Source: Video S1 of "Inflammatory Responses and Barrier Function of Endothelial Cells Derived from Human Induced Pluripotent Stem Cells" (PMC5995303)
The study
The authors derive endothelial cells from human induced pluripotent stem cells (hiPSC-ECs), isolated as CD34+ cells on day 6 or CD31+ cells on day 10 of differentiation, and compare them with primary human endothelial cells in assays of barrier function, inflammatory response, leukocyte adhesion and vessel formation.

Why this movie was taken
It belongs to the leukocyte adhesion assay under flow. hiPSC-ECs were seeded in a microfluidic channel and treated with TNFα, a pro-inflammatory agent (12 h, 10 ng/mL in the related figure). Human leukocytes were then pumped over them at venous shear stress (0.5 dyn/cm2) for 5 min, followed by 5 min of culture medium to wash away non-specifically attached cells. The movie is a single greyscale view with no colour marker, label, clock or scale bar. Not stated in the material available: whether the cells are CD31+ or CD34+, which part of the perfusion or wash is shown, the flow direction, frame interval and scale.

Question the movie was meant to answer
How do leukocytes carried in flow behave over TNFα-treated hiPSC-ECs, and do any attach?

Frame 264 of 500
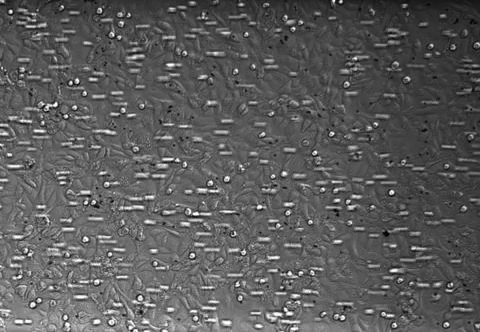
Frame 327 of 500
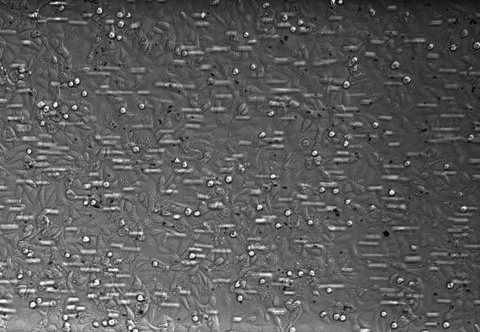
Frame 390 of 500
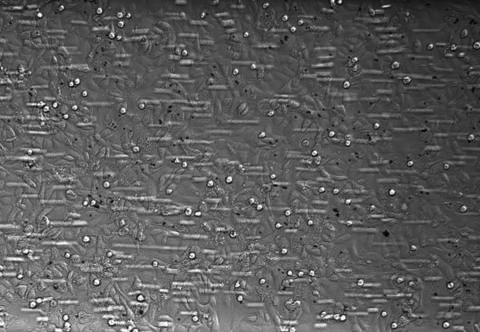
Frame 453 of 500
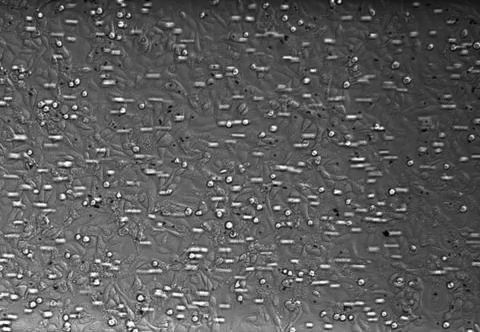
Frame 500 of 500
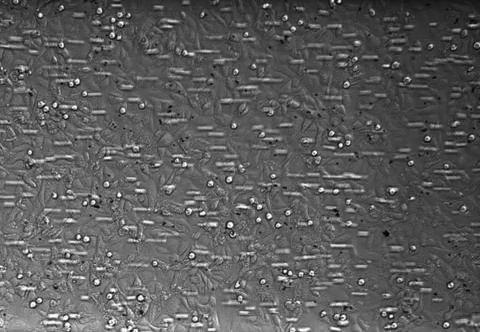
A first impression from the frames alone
One attached leukocyte moves downstream and back more than once, roughly in step with flow surges: recoiling tether or upstream crawling?. The notes read the downstream-and-back trip of this leukocyte (about 240-264) as probable crawling. Across the contact sheets the trip looks repeated and partly matched to flow. The cell lies a bit over one diameter out at frame 243, when carried cells leave long, faint streaks, and is back beside its neighbour by about 271. It moves out again by roughly half a diameter at 343, during the strongest surge, and is back by 357. From about 414 to 500 it drifts out slowly again. The neighbour hardly moves. A cell held by a stretchable membrane tether, or by a deformable patch of endothelium, would extend under drag and recoil when drag falls, and would do so repeatedly. Two points count against a purely elastic tether: the cell barely shifts at 390 despite very long streaks, and the late drift begins while flow is slack. A viscous tether that lengthens slowly, or crawling with occasional slips, would fit those better. Distances are estimates from small images.

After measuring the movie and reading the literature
Loosely held immune cell springs back against flow
One immune-type cell stuck to blood-vessel-lining cells was pushed downstream after most surges in the flow and clearly moved back upstream after three of eleven pushes, at an estimated speed far above crawling, as if sometimes held by a stretchy leash.

What could not be tested comes first: there is no membrane marker, controlled flow step, inhibitor or second movie, and no tether is visible. The motion is measured; its mechanism is inferred, from one cell.

That cell, a THP-1 monocytic cell just downstream of an immobile neighbour, does what the first reader saw. It moved about 8 px downstream between frames 228 and 240, more than a diameter, and was back by about 270; noise is about 0.2 px. A smaller trip of about 2 px coincided with the strongest surge, near 340. After 415 it stepped outward and stayed out.

This is not drift or a splice. The image shifts by at most 0.05 px, the neighbour stays put, and in each surge 98-100% of some 150-170 other attached cells move less than 1 px. The next-best out-and-back among 181 tracks is 2.1 px.

Pump surges act as natural perturbations. The cell stepped downstream after 11 of 16 flow rises, median 0.84 px; 0 of 277 time-shifted controls reached this, though the largest came close at 0.80. Without the main trip it is 9 of 12, with 2 of 200 controls. Recoil is less regular: full return after 3 of 11 steps, half after 1, little or none after 7. 'Moves out and back in step with flow' therefore holds for the outward half only. Both fitted returns slow exponentially, with time constants of 11 and 9 frames.

Crawling is unlikely because the return is too fast: up to 1/58 of carried-cell speed, about 2 µm/s on the slowest assumption, against 0.17 µm/s for fast monocyte crawling. Scale and frame interval are assumed. The adjacent endothelium does not move. A compliant link is the best explanation (0.75).

A plain spring is not enough. It is contradicted by the steps without recoil, by a flow-driven model that did no better than shifted flow, and by the main return, 87% complete by frame 262 at a mean flow equal to that of the outward leg (42.7 against 43.0 px/frame). Local flow did dip briefly at 248-250, so falling drag is not wholly excluded.

The source paper counts adherent cells, and I found no mention of this behaviour. Leukocyte tethers that extend and retract are established, THP-1 cells make tethers, and flow-driven out-and-back motion is published for T. cruzi and E. coli. It is a new case of a known kind; the return under sustained flow is the one open point, n = 1.

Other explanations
1. Active upstream crawling (0.08). For: upstream motion at steady, raised flow in 1 trip, the first reader's own refuting criterion; ICAM-1 is high on these cells and LFA-1/ICAM-1 supports upstream migration (abstract only). Against: estimated speed at least ~10x too high; exponential slowing; outward steps tied to flow rises. Test needed: actin or LFA-1 inhibition; cannot be run.
2. Slip and re-adhesion alone (0.07). For: 7/11 steps showed little or no recoil. Against: 3 full upstream returns.
3. Endothelium carrying the cell (0.05). Against: two adjacent patches move at most 0.15 px. A thin apical fold would be missed and counts as a link.
4. Altered drag as the whole cause of the return, such as the cell settling lower (about 0.1; overlaps the link hypothesis, since a pulling element is still needed). For: tilt and rim contrast change (rim confounded by the neighbour's halo); local flow dips to 37-38 at 248-250. Against: the return began at local 46-50 and mean flow did not differ.
5. Artefact: drift, splice, passing streaks (<0.02). Against: no duplicate frames, shift 0.05 px, fixed neighbour, no such response in other cells.

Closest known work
NEAREST IN LEUKOCYTES, opened: PMC8230032 (passages), review of neutrophil tethers. Same: tethers extend under flow, composite leukocyte-endothelial tethers extract and retract, 'even long tethers retract given sufficient time'. Differs: mostly rolling or instrument-held neutrophils.
NEAREST IN MOTION, opened: PMC10032539 (passages): T. cruzi on membrane nanotubules are dragged out under flow (fast extension, then creep) and return near their start when flow stops. Differs: parasite, visible tether, return on stopped flow.
PMC3683016 (passages): E. coli on pili move downstream on flow rises and back when flow is reduced.
PMC3656870 (passages): THP-1 membrane tethers via α4β1/VCAM-1. Differs: AFM; VCAM-1 is near absent on these hiPSC-ECs, so another ligand is likely.
PMC8485030 (passages): monocyte crawling speeds. PMC4928115 (abstract and reference list): tether breakage gives forward microjumps; cites Liu & Shao 2012, 'Tangential tether extraction and spontaneous tether retraction of human neutrophils' (PMC3514515), not in the open collection, known by title only and possibly closer than anything opened. PMC10651737 (abstract only): LFA-1-driven upstream migration.
LEFT AS NEW: a THP-1 cell on TNFα-treated hiPSC-ECs, moved by pump surges, with one return largely completed before flow fell. One cell.

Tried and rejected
First centroid tracker jumped onto the neighbour; replaced by a masked tracker. Automatic track 107 also begins on the neighbour, so its 17 px range and its surge rank are not used; its out-and-back at frame 238 agrees with the masked tracker. Spring-plus-creep model: no better than shifted flow, counted against a simple spring. Whole-trace correlation weak, ~0.2. Tether search by frame averaging: none seen; its gap residual is invalid because the baseline contains the resting cell. The claim that the cell generally recoils was narrowed after counting 3/11 full returns. Slow upstream drift of another cell (track 95) not used; identity uncertain.

